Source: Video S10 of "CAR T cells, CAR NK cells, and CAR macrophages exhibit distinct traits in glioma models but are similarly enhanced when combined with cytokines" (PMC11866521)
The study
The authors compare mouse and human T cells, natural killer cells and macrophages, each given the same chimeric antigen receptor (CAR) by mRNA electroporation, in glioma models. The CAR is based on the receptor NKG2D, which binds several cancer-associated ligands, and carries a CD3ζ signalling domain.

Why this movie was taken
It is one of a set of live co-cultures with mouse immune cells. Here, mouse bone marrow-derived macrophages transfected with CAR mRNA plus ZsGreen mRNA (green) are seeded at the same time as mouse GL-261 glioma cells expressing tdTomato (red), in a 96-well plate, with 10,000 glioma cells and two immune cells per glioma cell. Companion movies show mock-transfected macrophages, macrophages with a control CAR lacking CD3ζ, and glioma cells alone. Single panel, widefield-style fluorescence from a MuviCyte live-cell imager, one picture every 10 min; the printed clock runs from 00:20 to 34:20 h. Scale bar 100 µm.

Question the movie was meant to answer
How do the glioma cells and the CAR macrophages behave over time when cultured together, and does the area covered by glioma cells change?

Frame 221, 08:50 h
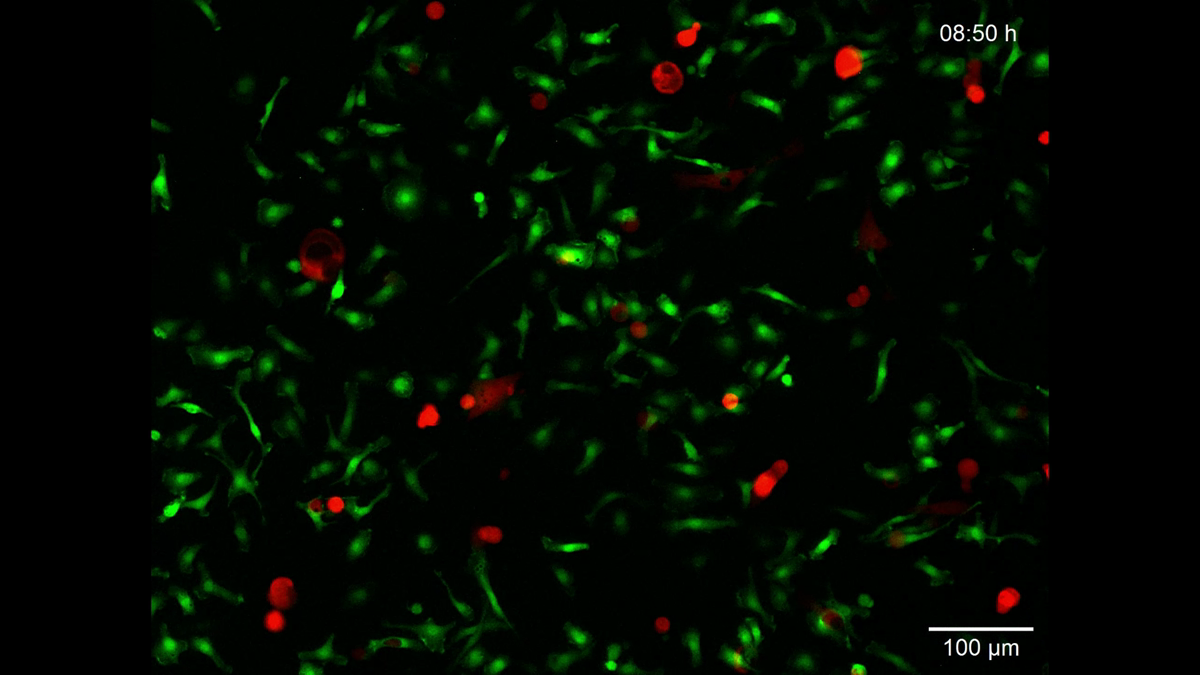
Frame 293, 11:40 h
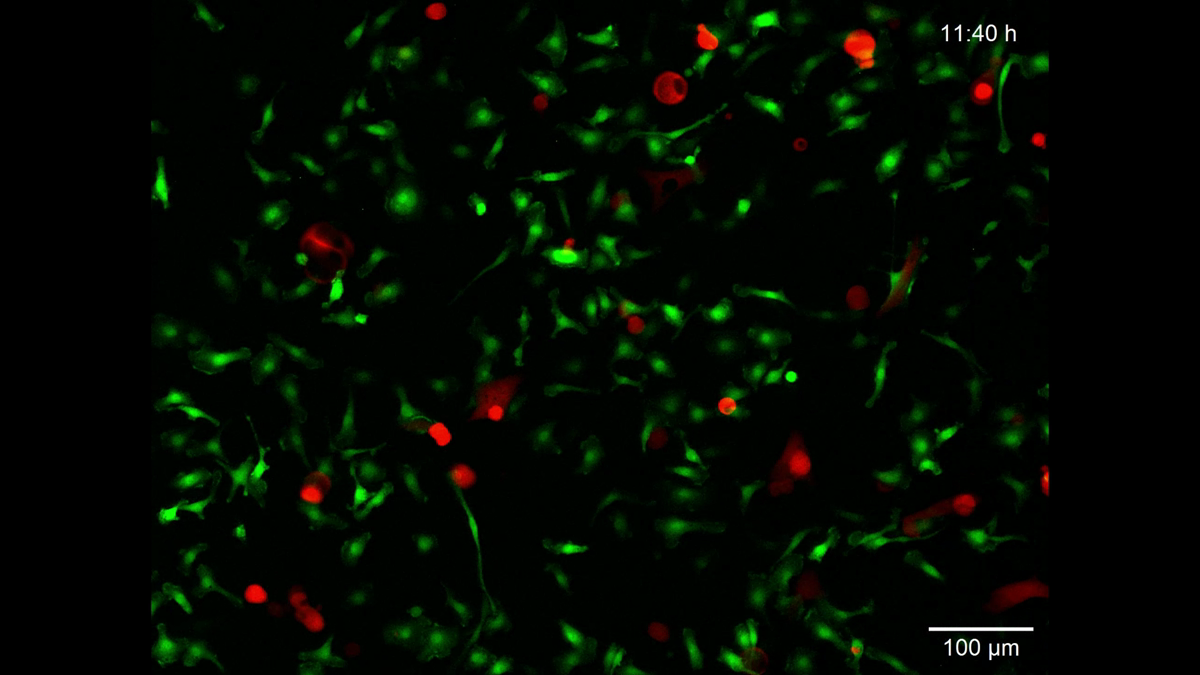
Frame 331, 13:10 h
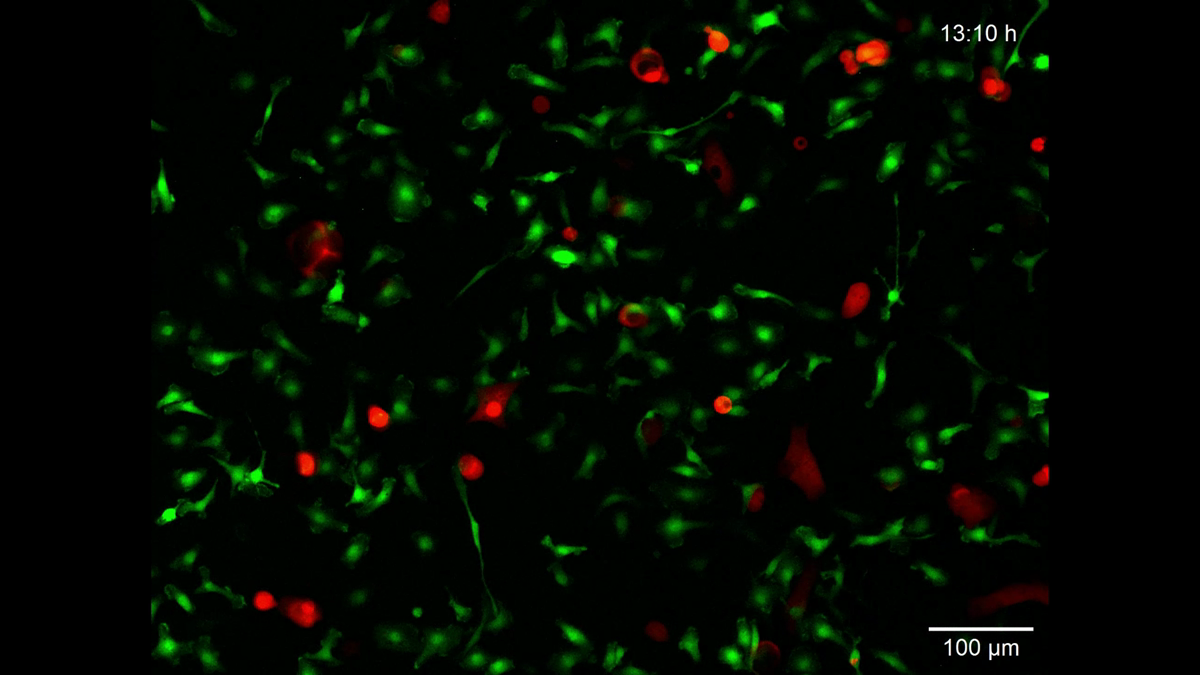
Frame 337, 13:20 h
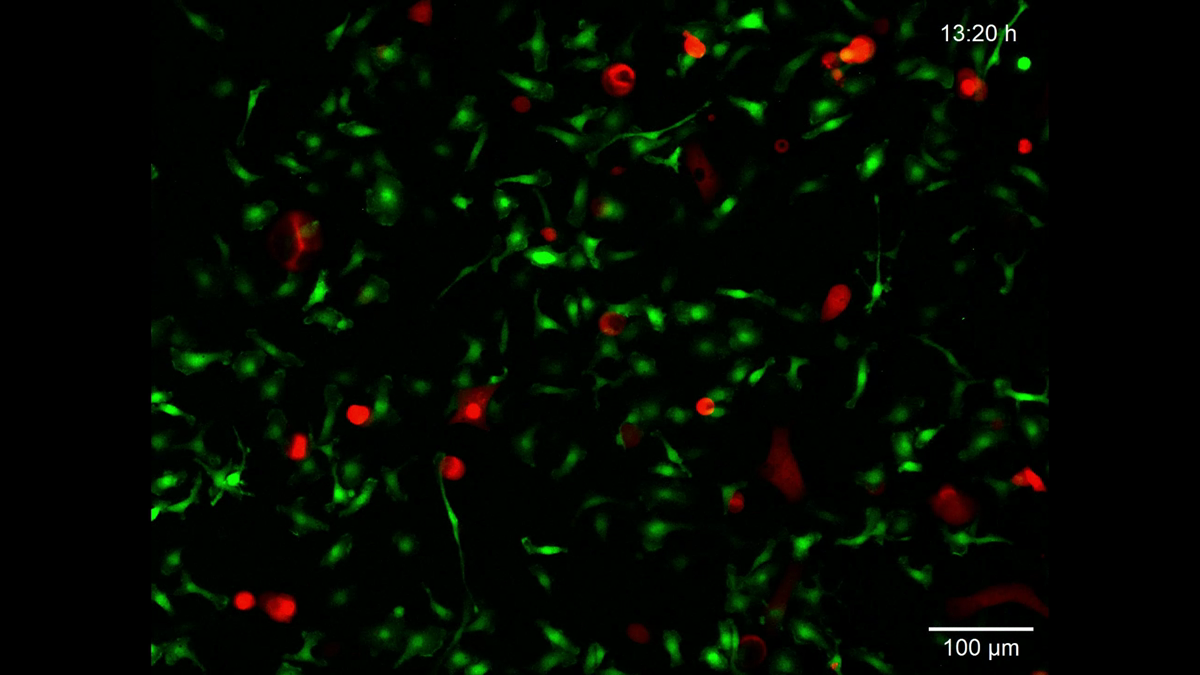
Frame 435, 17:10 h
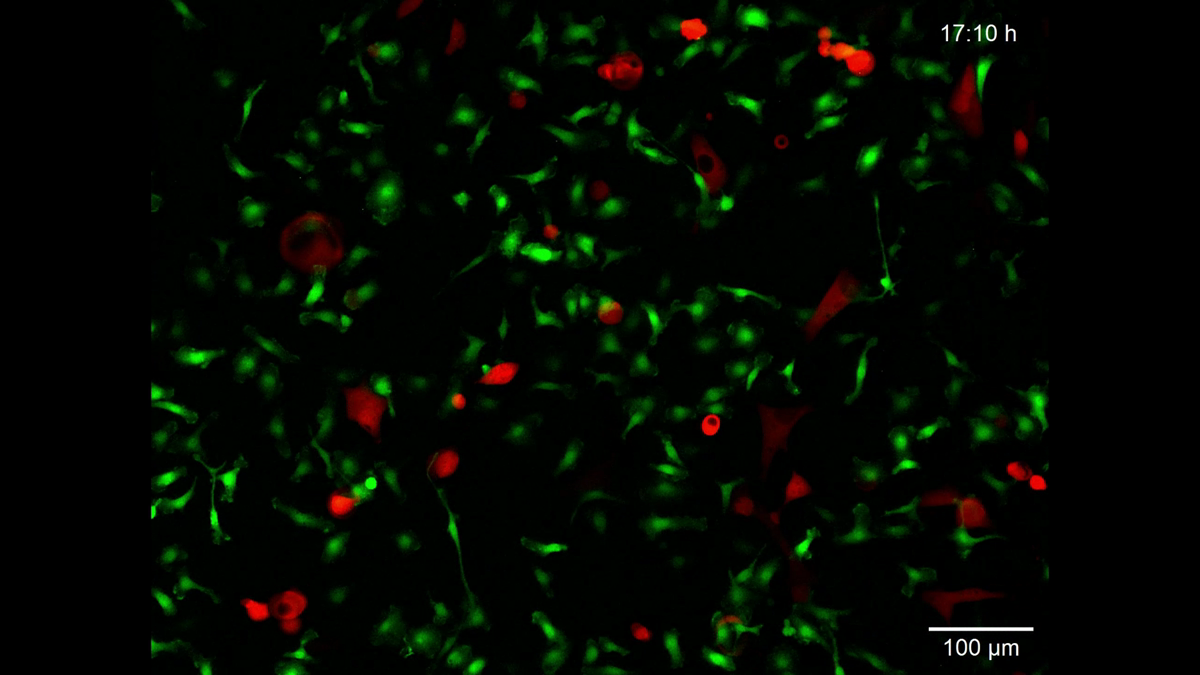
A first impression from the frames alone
One small tdTomato sphere appears to pass from a glioma cell to a macrophage and back to glioma cells, undigested. Seen: a compact sphere touches the flat cell early, lies fully within its outline at about 10:00-13:20, moves to its tip by 15:50 and is left behind by 16:40. A similar sphere then sits against a macrophage with mixed signal from about 17:10 to 24:30. From 25:30 to the end it rests at the junction of two flat glioma cells. Its size changes little, whereas the engulfed body near the lower edge disappeared by 11:20. Inference: it may be a small live cell, a passenger, or a body that entered and left a neighbour (transient cell-in-cell). Its resistance despite long contact suggests that small size alone does not make a meal.

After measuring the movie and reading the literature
Round glioma cell moved between neighbours, still intact
One small, round, red glioma body stays intact for 34 hours while it touches first one glioma cell, then a macrophage, then two more glioma cells; the images lack depth, so they cannot prove it was never inside one, but riding on cell surfaces fits best.

First, the limits. Whether the sphere was ever inside a cell needs depth, a membrane label and a viability dye. None exists, and the brightness test failed because red is clipped. What follows is one sphere in one movie.

The sphere is real and is one body. It is present in the first image and was tracked through 205 distinct time points, weakly at 20 of them beside bright cells; the eye confirms it at 62 in checks. The first reader picked it up late, but the feared break in identity did not occur.

Its contacts run as described, with corrections. At frames 83-109 the flat glioma cell sends out a thin protrusion that touches the sphere, and the two come together. The cell itself also advances and a macrophage lies alongside, so pulling is inferred. At 221-247 the sphere moves about 21 µm inward relative to the host. The host surrounds at least 0.8 of its rim at 6 of 12 points; at 337 this is 0.99, which counts against simple surface carriage. At the other 6 it lies at the margin. No vacuole rim is visible and the granules look unchanged, but both are judged by eye. When the host rounds and leaves, the sphere is free.

The macrophage stage is partial overlap: 70% mean green cover at 401-640, full cover at 3 of 56 points, with radius back at 6.75 px and red not falling. Radius read 7.5 px over the flat cell, probably from clipping. 'Back to glioma cells' is two flat cells moving in.

Survival beside macrophages is not peculiar to CAR macrophages: 2 of 3 other movies, mock and CARΔ(CD3ζ), contain such a sphere. Yet of 4 long-lived spheres seen with macrophages, 2 ended irregular or fragmented, and long tracks favour survivors. No resistance can be claimed, and the engulfed comparator was not confirmed.

Surface cargo fits best, at about 0.7. Transient cell-in-cell remains possible at about 0.12. Exit from such a state is known (PMC5624876), as is surface carriage of beads (PMC5299216). The parts of the source paper read do not mention it; Figure S2 was not viewed as an image. The single protrusion contact and release is the only detail left as new, and it is of modest interest.

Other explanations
1. Transient cell-in-cell then exit, about 0.12. FOR: near-complete rim at 6 of 12 points; in MCF7, 4 of 13 inner cells left the vacuole (PMC5624876). AGAINST: no vacuole rim seen; rim incomplete in between. Not excluded.
2. Overlap without adhesion, or pushing by the neighbouring macrophage, about 0.1. FOR: no z-data; a macrophage is alongside at 83-109. AGAINST: approach follows protrusion contact; large inward move relative to the host.
3. Macrophage phagocytosis then release, about 0.06. FOR: mixed colour; full cover at 3 of 56 points. AGAINST: partial cover at 53 of 56; no loss of size or red.
4. Different bodies joined, about 0.02. AGAINST: track through 205 images; weak at 20.
Separately, 'small size alone does not make a meal' is untested: of 4 long-lived spheres seen with macrophages (2 in S10, 1 in S8, 1 in S9), 2 stayed round to the end and 2 became irregular or fragmented (S10 from about frame 541; S8 by 871). These were picked as long tracks, so survivors are over-represented and no rate follows.

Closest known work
Nearest opened: PMC5624876 (passages), entosis in A431 and MCF7; 4 of 13 inner cells exited. Same: a round cell joined to a flat one, later free. Differs: vacuole and crescent nucleus shown there, not here.
PMC5299216 (passages): small objects bound near a cell edge are carried on the surface towards the nucleus by actin flow. Same: inward carriage. Differs: 1 µm bead on fibroblasts; 13 µm body here, motor untested.
Abstract openings only: PMC3312890 (astrocytes collect and engulf dead cells), PMC6695441 (non-professional phagocytosis; both), PMC13522565 (epithelial clearance in zebrafish).
Left as new: only the single sequence of protrusion contact, inward movement and release of an intact glioma body by a glioma cell. 7 queries found no such report.

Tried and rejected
Brightness-sum test for inside versus on top: unusable, red clips at about 235. First threshold on the tumour-only movie kept 28 images; redone with 205. Two script failures. First views for the comparator showed other bodies. A check's scale-bar reading was cropped. Green cover uses a fixed display threshold of 30. Track counts (at least 60 steps: 5, 11, 6, 7) are affected by merging, and are not used as rates.

